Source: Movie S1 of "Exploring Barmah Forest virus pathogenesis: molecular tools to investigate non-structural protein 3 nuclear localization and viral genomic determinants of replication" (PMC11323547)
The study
The authors build an infectious cDNA clone of Barmah Forest virus (BFV), a mosquito-borne alphavirus, and use it to make tagged and mutant viruses, which they study in mammalian and mosquito cells and in mice. One protein of interest is nsP3, a non-structural protein that is part of the viral RNA replication machinery.

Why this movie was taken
It follows the tagged virus BFV-P3mCh, which carries the non-mutated nsP3 sequence with mCherry inserted in it, in living cells. A companion movie shows a virus with a point mutation in nsP3. Vero-E6 (monkey kidney) cells were infected at an MOI of 1.0 and kept at 37°C on an EVOS imaging system. Left panel: mCherry fluorescence (red), reporting nsP3-mCherry made by the virus. Right panel: greyscale view of the cells, apparently transmitted light of the same field (not stated). One image every 30 min; the printed clock runs from 5.5 h to 24.5 h post-infection. Scale bar 100 µm.

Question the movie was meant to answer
Where in the cells is nsP3-mCherry found, and how do its amount and distribution change over time?

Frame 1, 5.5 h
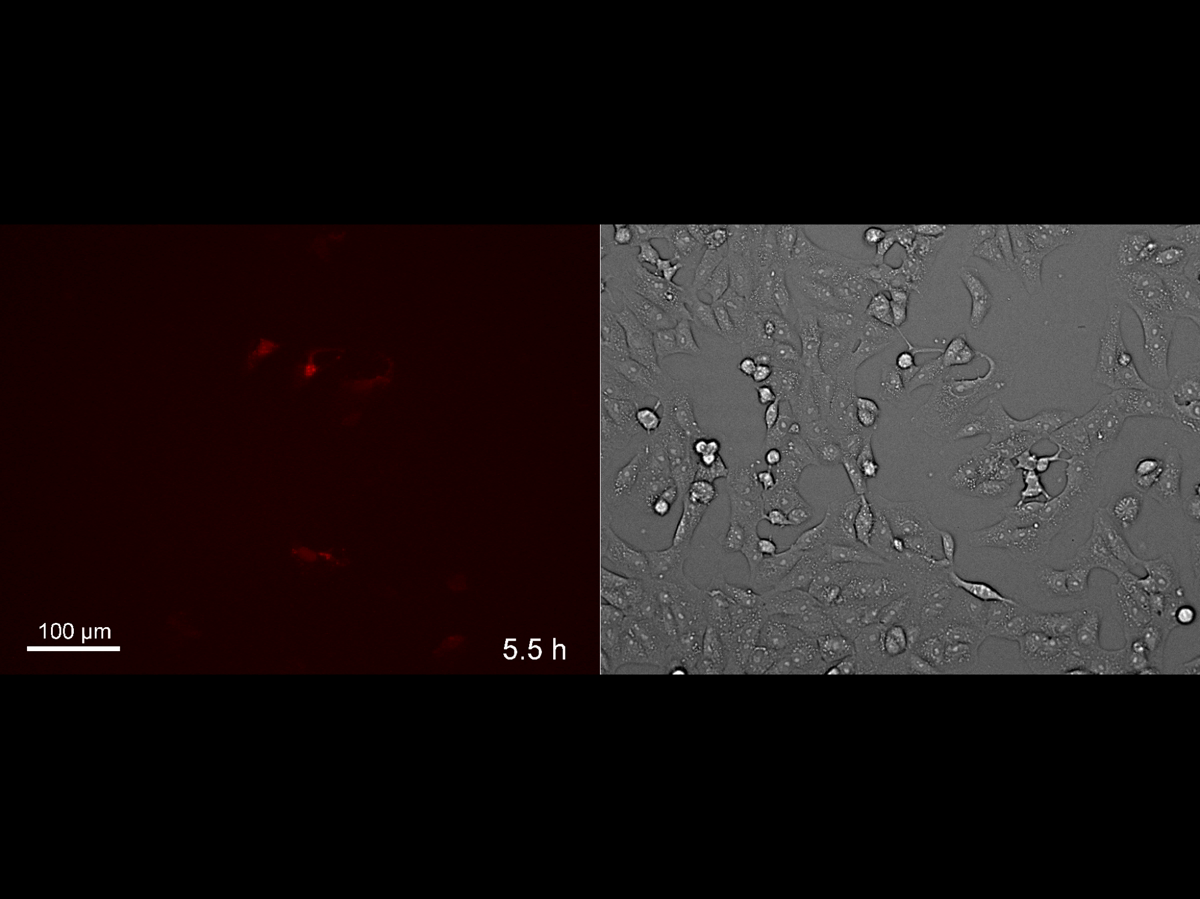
Barmah Forest virus is replicating in the cytoplasm of Vero-E6 cells, and so far only a few cells have made enough nsP3-mCherry to see. As in other alphaviruses, the incoming positive-strand RNA is translated directly into a non-structural polyprotein, which is cut into nsP1 to nsP4. These proteins build RNA-copying complexes in small pockets of the plasma membrane and of vacuoles (PMC8399458). nsP3 also gathers elsewhere: in transfected mammalian cells, Barmah Forest nsP3 forms cytoplasmic granules with the host protein G3BP and can also fill the nucleus (PMC7905232). The mCherry therefore reports viral protein production and where nsP3 goes, but cannot alone separate replication complexes from other nsP3 pools.

At 5.5 h, about eleven cells carry signal. The faintest show an even haze across the cell body, nucleus included, while one already has a smooth, nucleus-sized oval beside brighter spots; another has a long, faintly labelled process. At an MOI of 1, about 63% of cells should receive at least one infectious particle if the titre applies here, so many dark cells are probably infected but below detection. The scattered round cells are nsP3-negative, so rounding cannot yet be read as viral damage.

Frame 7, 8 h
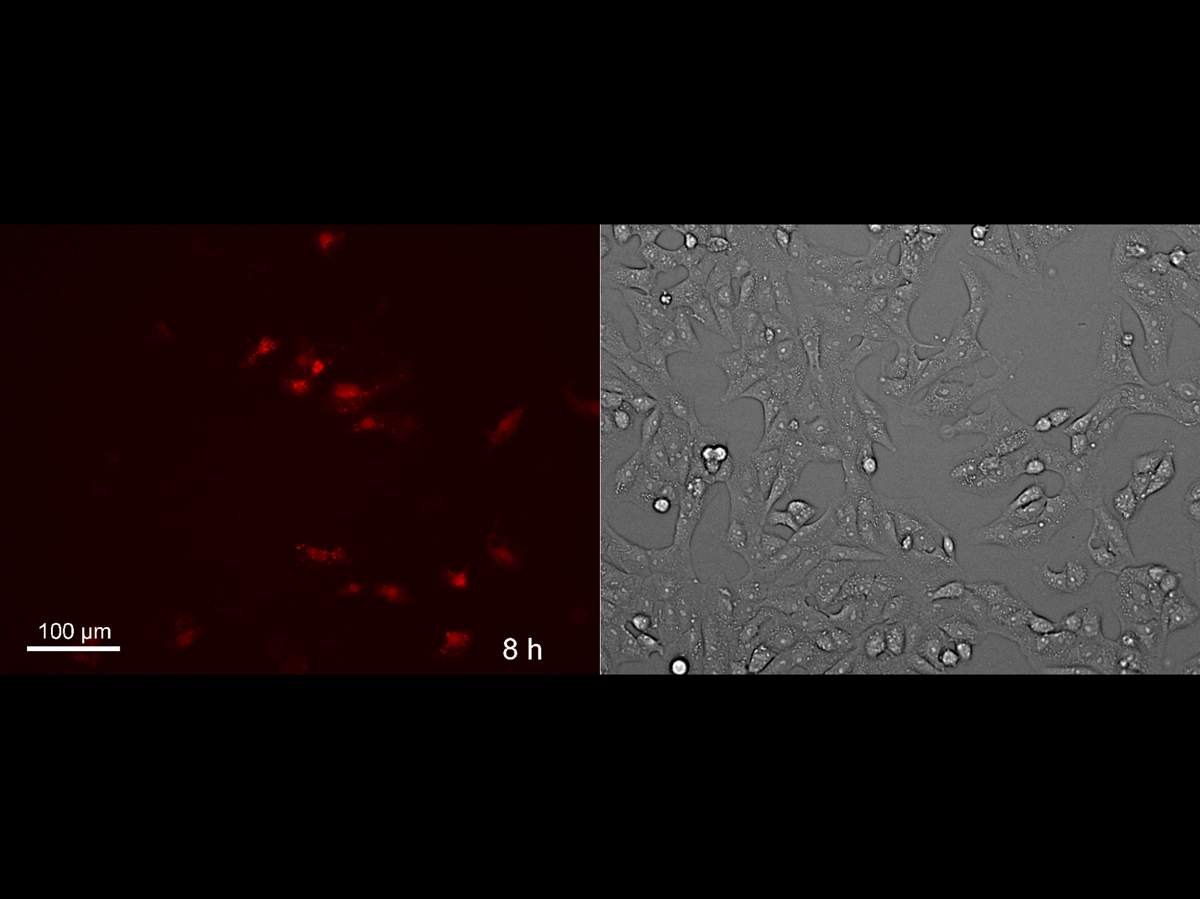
Barmah Forest virus is now producing nsP3 in more cells and in larger amounts per cell: roughly twice as many cells are visible as at 5.5 h, and the early ones keep brightening. Onset is staggered, with some cells emerging around 6 to 6.5 h and others only after 7 h. This probably reflects uneven entry and replication from the original inoculum more than spread, since a second round would have little time to become visible.

nsP3-mCherry is also separating into two pools. Late starters begin as an even haze, while several earlier cells carry discrete spots around a diffuse, oval central signal. The spots may be G3BP-type granules or replication-associated clusters. The oval lies over the nucleus, which the transmitted-light view marks by its bright nucleolus, so part of the nsP3 is probably inside the nucleus; cytoplasm above or below it could add to the signal.

The monolayer is not collapsing: fewer cells are rounded, and many have flattened, some probably after division. nsP3-positive cells remain attached, so accumulation precedes obvious damage.

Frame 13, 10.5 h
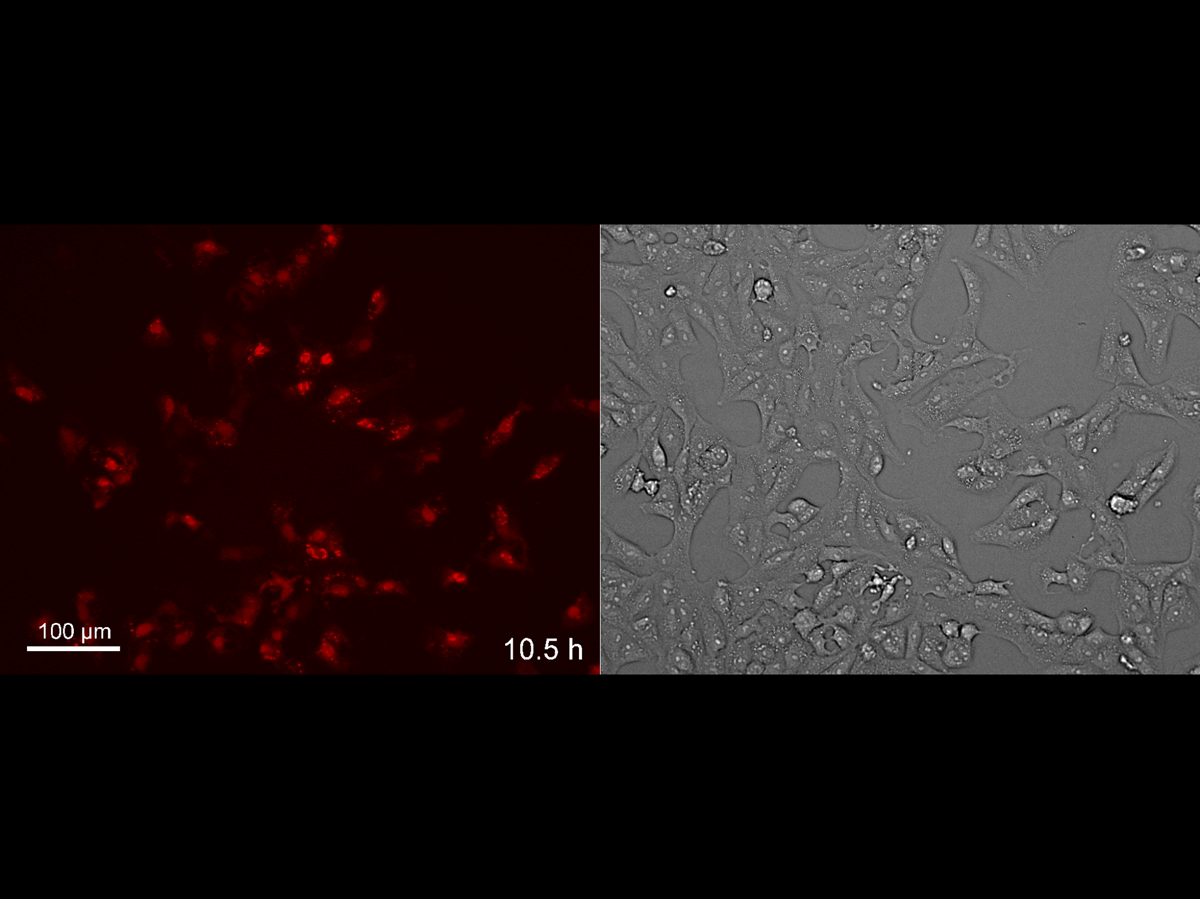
Barmah Forest virus nsP3 becomes visible across much of the monolayer in this interval, with positive cells rising roughly threefold. Most are probably late starters from the original inoculum; some may be second-round infections, since the earliest cells could by now have released virus. New positives appear both beside older ones and far from them, so timing and position do not settle it.

nsP3-mCherry repeats its sequence: one cell that is an even haze over cytoplasm and nucleus at 8.5 h has, by 10 h, a bright smooth nucleus and discrete cytoplasmic spots, as if the protein had left the free cytoplasm for these two pools. Nearly all compact central signals now enclose a nucleolus, which favours nuclear nsP3. One long-positive cell has gained coarse spots along the edge of its nuclear oval; the interior keeps its signal, so this looks like assembly at the nuclear margin and not exclusion from the nucleus.

Most positive cells remain spread. In the crowded lower region, one nsP3-positive cell rounds up at 10 h and becomes two blebbing bodies by 10.5 h, while an nsP3-negative neighbour does the same; division is more likely than virus-induced death.

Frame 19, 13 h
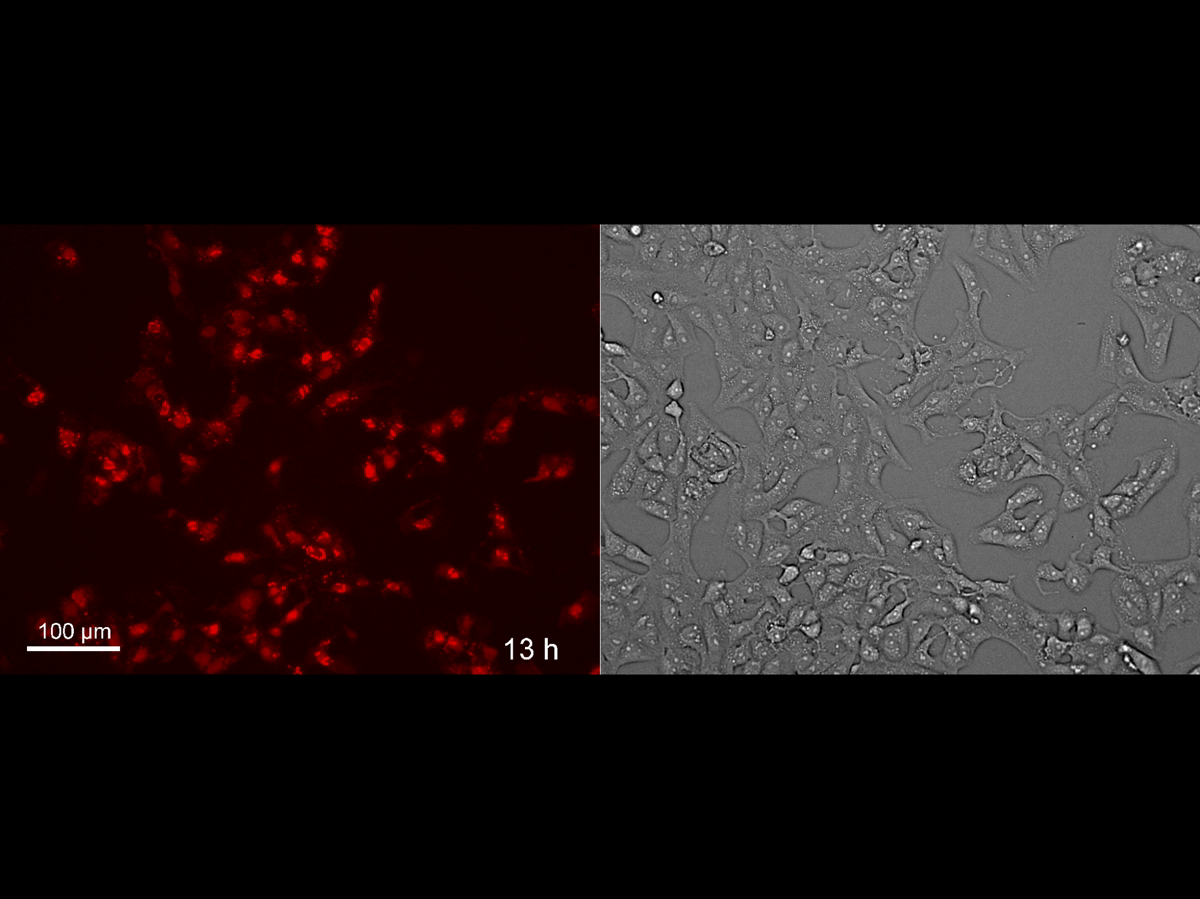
Barmah Forest virus keeps recruiting cells into visible nsP3 production, and the newest positives mature quickly: one cell barely detectable at 11 h is bright by 12 h. Many newcomers adjoin older positives, as local second-round spread would predict, but others are isolated and could be late starters. A central patch of attached cells stays largely dark, so infection is still uneven or below detection there.

Older cells mostly keep their assemblies, with cytoplasmic spots persisting for hours and some growing brighter. The nuclear pool is meanwhile changing in some cells: one nucleus that was evenly filled at 10.5 h carries a ring of nsP3-mCherry by 12 to 13 h, with the nucleolus at the ring's centre. This suggests that nuclear nsP3 can condense at the nuclear margin or around the nucleolus; many other nuclei remain filled.

Despite this load, the monolayer holds. Beside the left-hand group, an nsP3-negative cell rounds at 12.5 h, becomes a pair by 13 h and so appears to divide. The nsP3-positive cell that split at 10 to 10.5 h partly respreads by 12 h, so visible nsP3 does not by itself seem to stop a cell from dividing.

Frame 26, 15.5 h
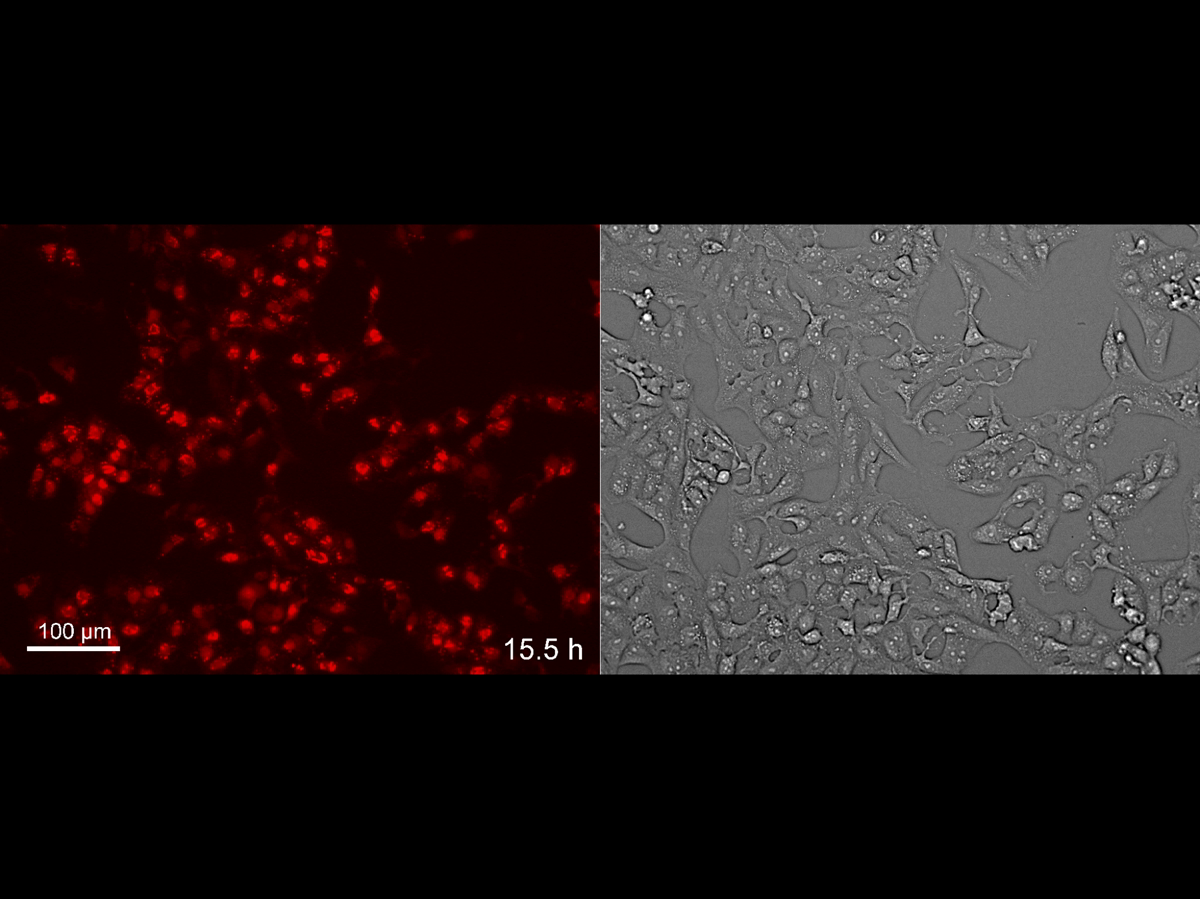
Barmah Forest virus is now filling in the gaps within already infected groups. Around the left-hand island of strongly positive cells, neighbours that were dark or barely hazy at 13 h become visible by 14.5 h, and several carry discrete nsP3 spots an hour later. This clustering strengthens the case for local second-round infection, although late starters in a shared neighbourhood remain possible. Part of the central monolayer still lags, with only faint cells emerging.

Within cells, nsP3-mCherry occupies two clear pools: small cytoplasmic spots and a bright mass about 13 µm across. The mass fits the nucleus in size and position, with the nucleolus near its middle, so most of it is probably nuclear nsP3. It is solid in many cells and split into lobes, bars or a ring around the nucleolus in others. The masses persist for hours, so they look like stable accumulations.

Most of the monolayer stays attached, and some cells round and appear to divide. Refractile, contracted clumps appear at the right side by 15 to 15.5 h, yet several lack nsP3 signal and could be dividing cells, so virus-induced death is unproven.

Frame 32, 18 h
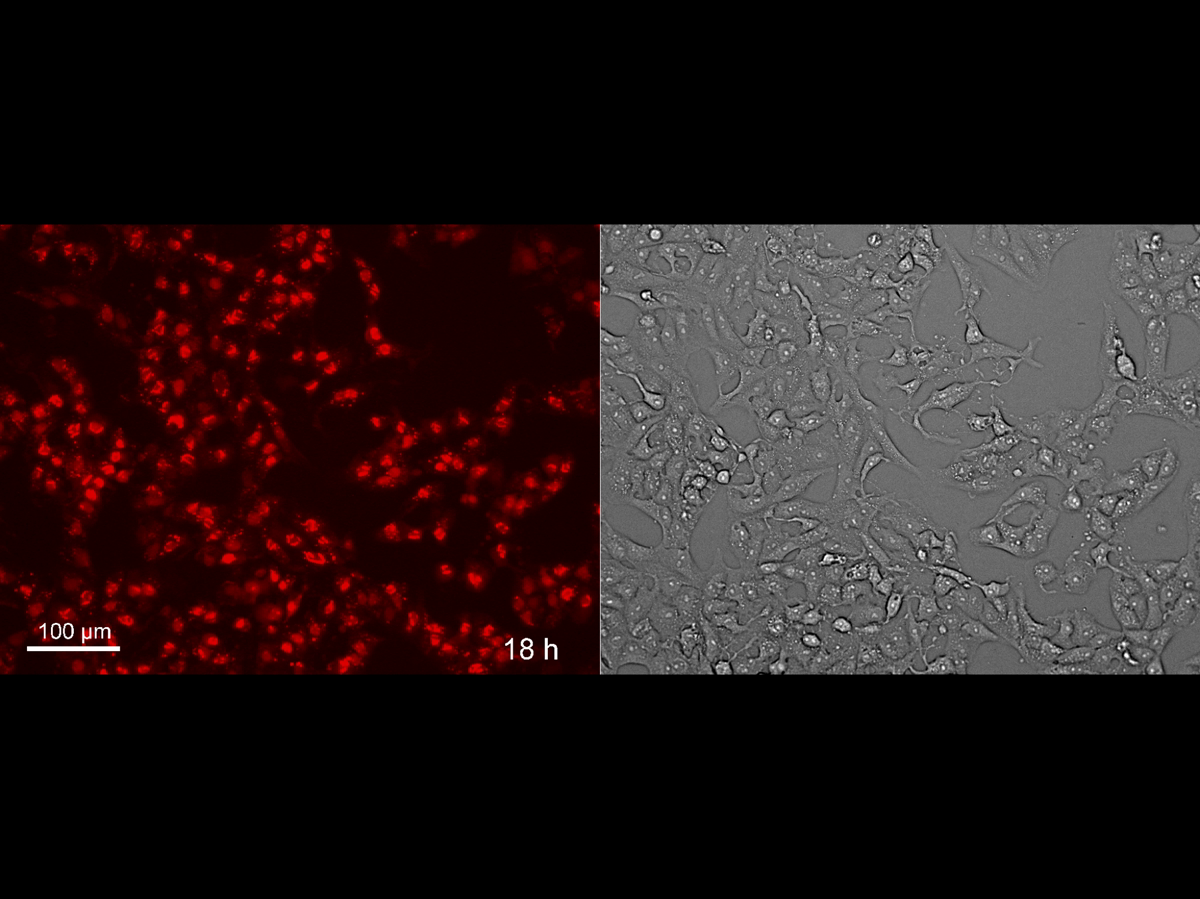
Barmah Forest virus is still extending nsP3 production outward from established groups. Hazy cells along the upper and lower edges of the left-hand island strengthen, and faint cells emerge in the previously dark upper right corner. Edge growth fits local second-round infection, though distant newcomers could be late starters.

Newly positive cells also repeat the order of haze, then assemblies, and the nucleus takes part. An elongated cell below the island has an evenly filled nucleus at 16 h; by 17 to 18 h the nuclear signal has become lumpy and then gathers around the nucleolus, while separate spots and streaks form beside it in the cytoplasm. In the left island, another filled nucleus is starting to brighten along one side. Older cells keep their bright nuclear masses, so growth in total signal now comes largely from recruitment and younger cells.

Most rounded cells now carry nsP3, including several in the left island, which suggests early cytopathic stress, although some may be dividing. The refractile clumps on the right loosen and flatten by about 16.5 h, arguing against wholesale death there, while a blebbing, contracting cell at upper right lacks obvious nsP3.

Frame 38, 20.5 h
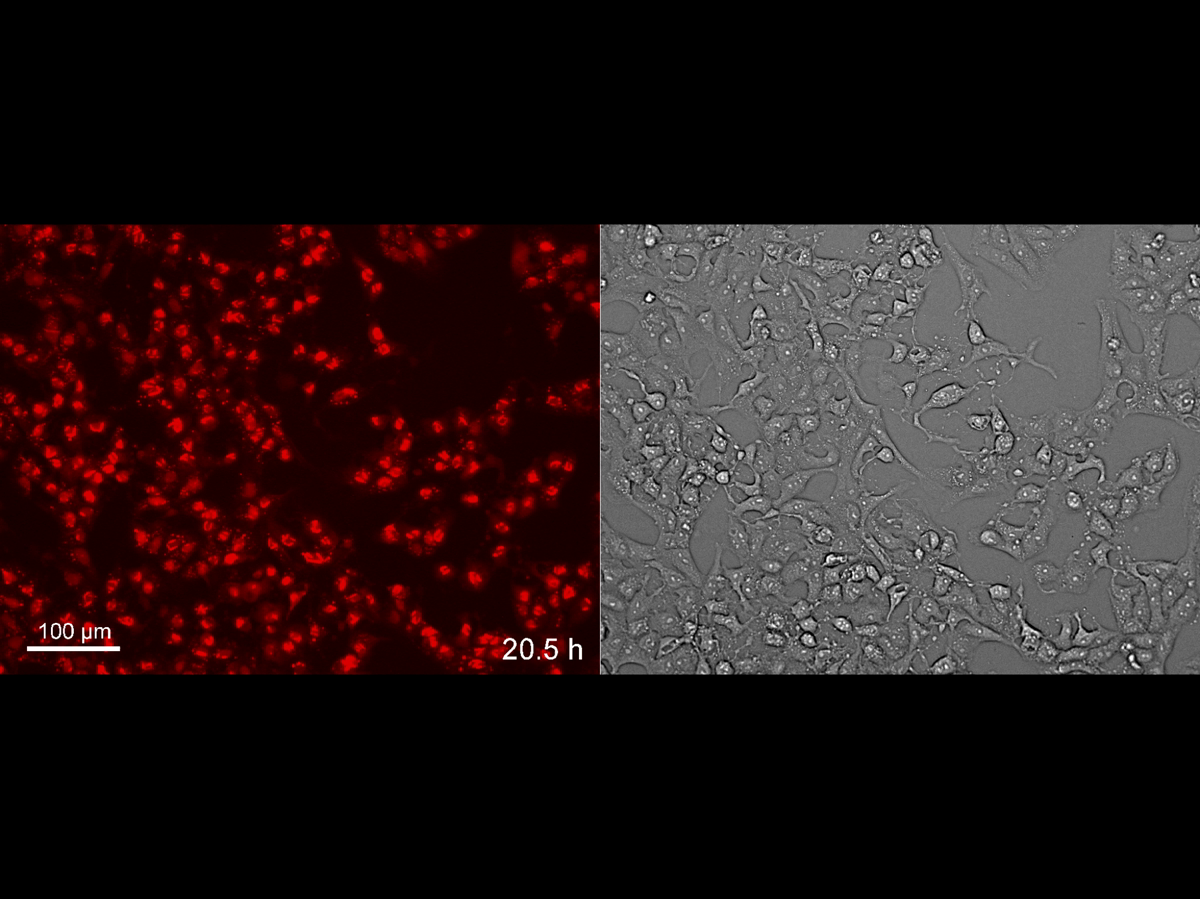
Barmah Forest virus infection is now shifting from recruitment toward visible host-cell change. New nsP3-positive cells still appear between and beside the left-hand groups, the hazy clusters along the top and upper right strengthen, and the lagging central cells have mostly lit up. What stays dark near the centre is now largely cell-free space.

In older cells, nuclear nsP3-mCherry is arranged as horseshoes, paired bars or rings. One nucleus that had been evenly filled for hours shows a horseshoe cupping its nucleolus by 18.5 h and keeps it to 20.5 h. These shapes lie within the outline of the nucleus, so they are more likely intranuclear assemblies than cytoplasm wrapped around it. Solid masses may be denser versions of the same thing.

One cell with a rim of nsP3 spots rounds at 18 h, becomes two touching bodies at 18.5 h, and both flatten again by about 19 to 20 h with the spots shared between them. It therefore divides while infected, and dilution into two spreading daughters probably explains its dimmer signal. Elsewhere more cells contract, notably at the top centre and in the left island, and nearly all of them carry nsP3, which probably reflects cytopathic stress.

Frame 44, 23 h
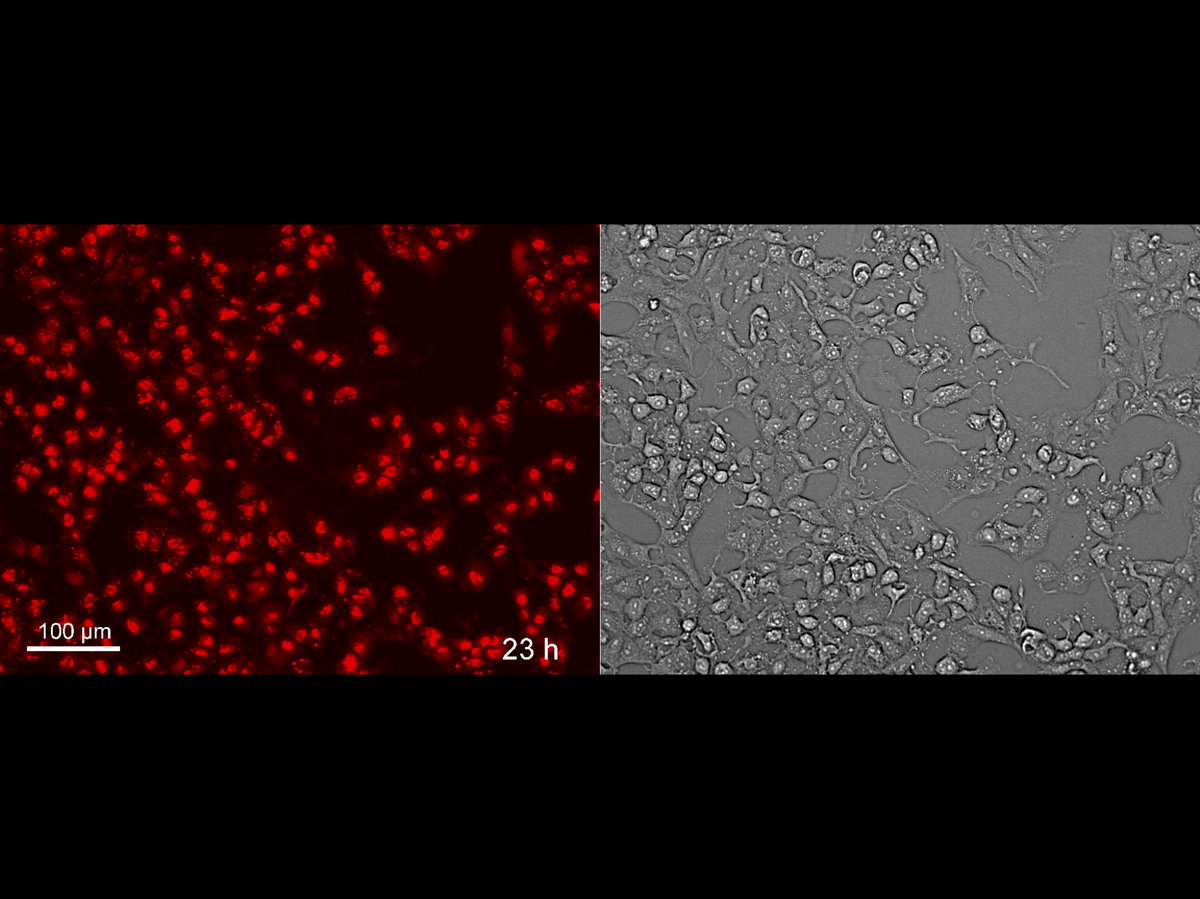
Barmah Forest virus has reached most of the visible cells, so the main change is now in the hosts: the number of compact, rounded cells roughly doubles between 20.5 and 23 h, and nearly all of them carry nsP3. In the left island and along the top centre, spread cells draw in and gain sharp, bright outlines, most clearly from about 21.5 h. This strengthens the case for cytopathic stress, probably from lost adhesion and cytoskeletal collapse, but most of these cells stay attached and fluorescent, so rounding is not yet proof of death.

Recruitment continues slowly. Spread cells bordering the upper-right gap show a faint haze by 21.5 h, which strengthens over the nucleus, and their already infected neighbours gain clearer spots.

Older cells keep their nuclear horseshoes and paired bars, and the surrounding cytoplasmic spots, with little rearrangement even as bodies contract. The assemblies are therefore persistent, though individual molecules may still exchange. At upper left, some nuclei stay evenly filled throughout while one gains a bright internal streak by 23 h, so condensation of nuclear nsP3 is not uniformly fast.

